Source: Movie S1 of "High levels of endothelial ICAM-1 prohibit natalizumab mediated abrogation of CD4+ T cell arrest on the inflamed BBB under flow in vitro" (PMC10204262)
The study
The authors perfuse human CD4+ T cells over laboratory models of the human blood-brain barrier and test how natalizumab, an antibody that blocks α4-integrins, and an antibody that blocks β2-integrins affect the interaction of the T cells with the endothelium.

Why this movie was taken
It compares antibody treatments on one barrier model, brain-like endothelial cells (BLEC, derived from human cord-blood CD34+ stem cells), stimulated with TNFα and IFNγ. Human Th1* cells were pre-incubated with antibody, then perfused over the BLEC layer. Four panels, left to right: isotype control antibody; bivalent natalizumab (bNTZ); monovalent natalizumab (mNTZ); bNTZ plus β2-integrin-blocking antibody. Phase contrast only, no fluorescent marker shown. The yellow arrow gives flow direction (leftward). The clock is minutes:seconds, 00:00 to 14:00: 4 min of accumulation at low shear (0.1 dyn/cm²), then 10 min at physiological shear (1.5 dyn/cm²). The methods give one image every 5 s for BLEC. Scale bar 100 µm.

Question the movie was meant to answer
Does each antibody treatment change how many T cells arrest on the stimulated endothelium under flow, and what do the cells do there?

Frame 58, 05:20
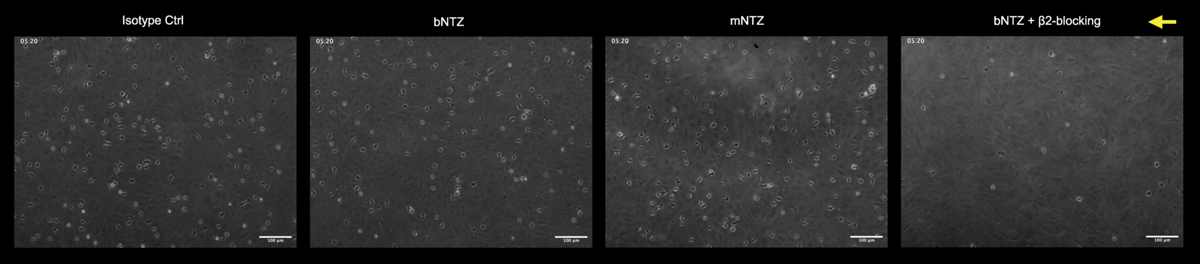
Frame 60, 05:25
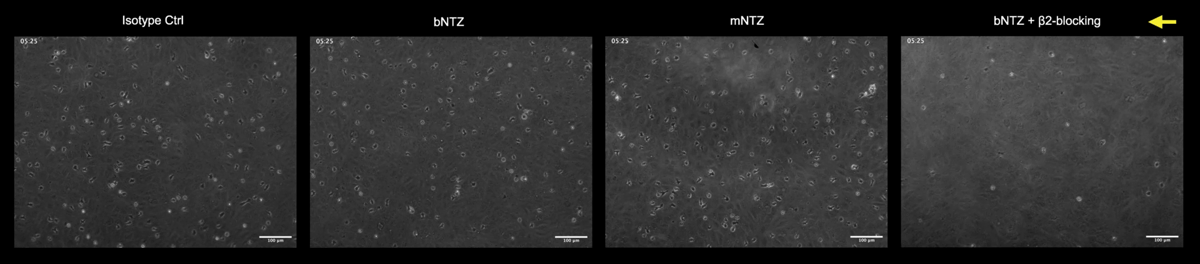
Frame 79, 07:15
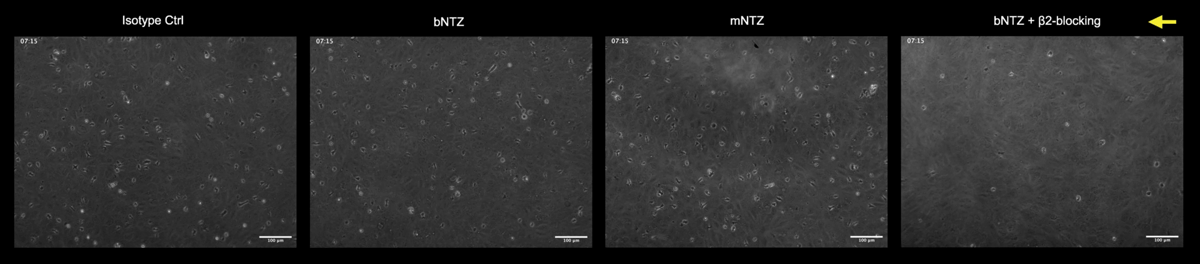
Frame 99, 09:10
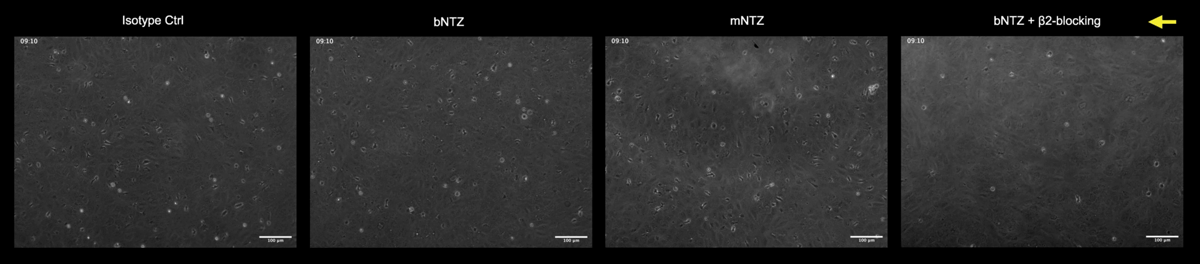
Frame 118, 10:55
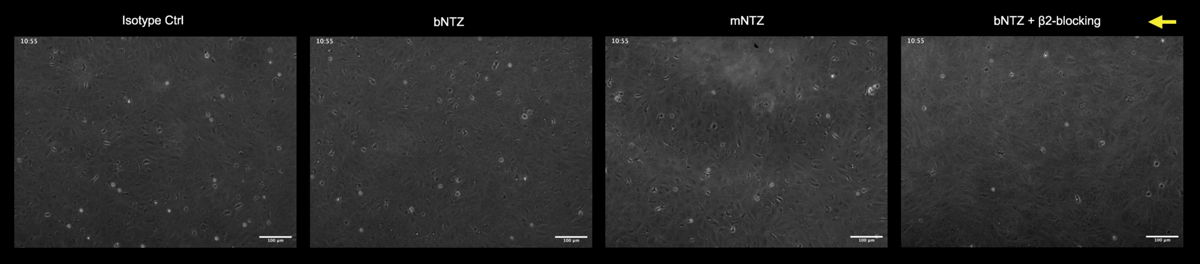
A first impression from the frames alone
Α4-blocked T cells turn from bright to flat dark profiles in place, probably crossing. Seen: cells lose their bright outline one at a time without moving downstream. Under mNTZ a half-bright, half-dark cell becomes a dark elongated profile about 25 µm long within about a minute. Established: T cells beneath endothelium lose phase brightness. Inference: diapedesis continues with α4 blocked, although extreme flattening on top looks the same.

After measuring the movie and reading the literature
Α4-blocked T cells darken in place, probably crossing
T cells coated with the multiple sclerosis drug natalizumab stop on a model blood-brain barrier and turn from bright to dark one by one where they sit, most likely because they squeeze under the layer, as the paper itself already counts.

To leave the blood, a T cell must stop on the vessel wall and then squeeze through it. Natalizumab blocks α4-integrins, one of the grips used for stopping. The first reader saw natalizumab-coated T cells lose their bright outline in place and proposed that they still cross.

What is seen: 58 of 93 isotype, 61 of 92 bivalent and 68 of 113 monovalent cells lost their halo by 10:55, at scattered times and usually within one pixel (3.2 µm) of where they began. Endothelial texture was steady and nothing drifted. Close-ups show half-bright cells turning into dark, shape-changing bodies. Dark bodies could be segmented at only 34 of 63 monovalent sites, 14 of 48 bivalent and 8 of 40 isotype, and were shorter than stated: median 14 µm under mNTZ.

What is untested: whether the dark cells lie under the layer. The movie has no z information. The main rival is flattening on top, which a protocol paper warns about. If adhesion to the ligands alone darkened cells, it should happen without endothelium. There, only 9 of 245 cells on ICAM-1, 14 of 411 on VCAM-1 and 37 of 361 on both lost the halo in about four minutes. The same tracker, on this movie blurred to the same scale, still found 22 of 64, 29 of 68 and 23 of 89. On a second endothelium, 28 of 32 initially green halo-losing control cells and 13 of 16 natalizumab cells kept their label in place, so few had washed away.

Evidence against comes from four sides. Brightness returned at 8 of 65, 6 of 70 and 18 of 78 sites, more than at displaced positions (2.6-4.3%), so a minority may only have flattened. HBMEC cells rarely faded (12 of 248, 17 of 216). Residual motion did not separate crossing from detachment. The double-blocked panel is no control, since 15 of its 17 objects predate T cell arrest.

The source paper settles novelty. Figure 1F plots diapedesis as the fate of about 80% of arrested Th1* cells under control, bivalent and monovalent natalizumab alike; the text says natalizumab did not significantly affect post-arrest behaviour, whereas β2 blockade reduced diapedesis. The laboratory published the bright-above, dark-beneath rule in 2013. Only fade times are left, longest under mNTZ in one field with higher contrast. The finding is real, most likely read correctly, and already reported.

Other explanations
1. Flattening on the apical surface. About 12% as the main cause; likely in a minority, plausibly up to the 9-23% of sites where brightness returns. For: PMC9254146 warns that flattened cytotoxic T cells darken and later brighten. Against: halos are mostly kept on ICAM-1 or VCAM-1 alone. Not excluded: flattening that only endothelium induces.
2. Detachment. About 3% as the main cause. For: 35% of isotype fades take 10 s or less. Against: no mean downstream shift, bodies remain in galleries, green stays in place in S3 (a different endothelium). The residual-motion test failed to discriminate (only 4 abrupt vanishers, same values). BLEC movie has no label.
3. Focus, drift or display change. Below 1%: texture constant, zero drift, unsynchronised losses.
4. mNTZ-specific effect. Not supported: similar fractions in isotype and bNTZ.

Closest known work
Nearest: PMC10204262, the source paper (opened): same experiment, same conclusion, 3 experiments over 30 min. What is left as new is only per-cell halo-loss times and a no-endothelium comparison.
PMC3560242 (opened, passages): same laboratory's method, mouse CD4+ T cells on mouse brain endothelium under flow; phase-bright above, phase-dark beneath. Same optical reading, other species, no natalizumab in the passages read.
PMC9254146 (opened, passages): human cytotoxic T cells on HUVEC under flow; crossing scored by bright-to-dark change, with a warning on reversible flattening.
PMC6996191 (opened, passages): human Th subsets crossing brain barriers; no natalizumab-on-BLEC result in the passages read.

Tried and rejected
First tracker, low threshold, jumped to neighbours and found only 40/124, 28/118 and 23/147 losses by 10:55; replaced by one calibrated on quiet background. Residual motion at loss sites: above quiet background (AUC 0.88-0.94) but the same at 4 abrupt vanishers, so dropped. Panel 4 as a negative control: dropped, because 15 of 17 bright objects were already there at frame 1. The earlier 'about half keep green' used a denominator that included cells not green at the start; corrected to 28/32 and 13/16. Typical length of 25 µm: not supported.

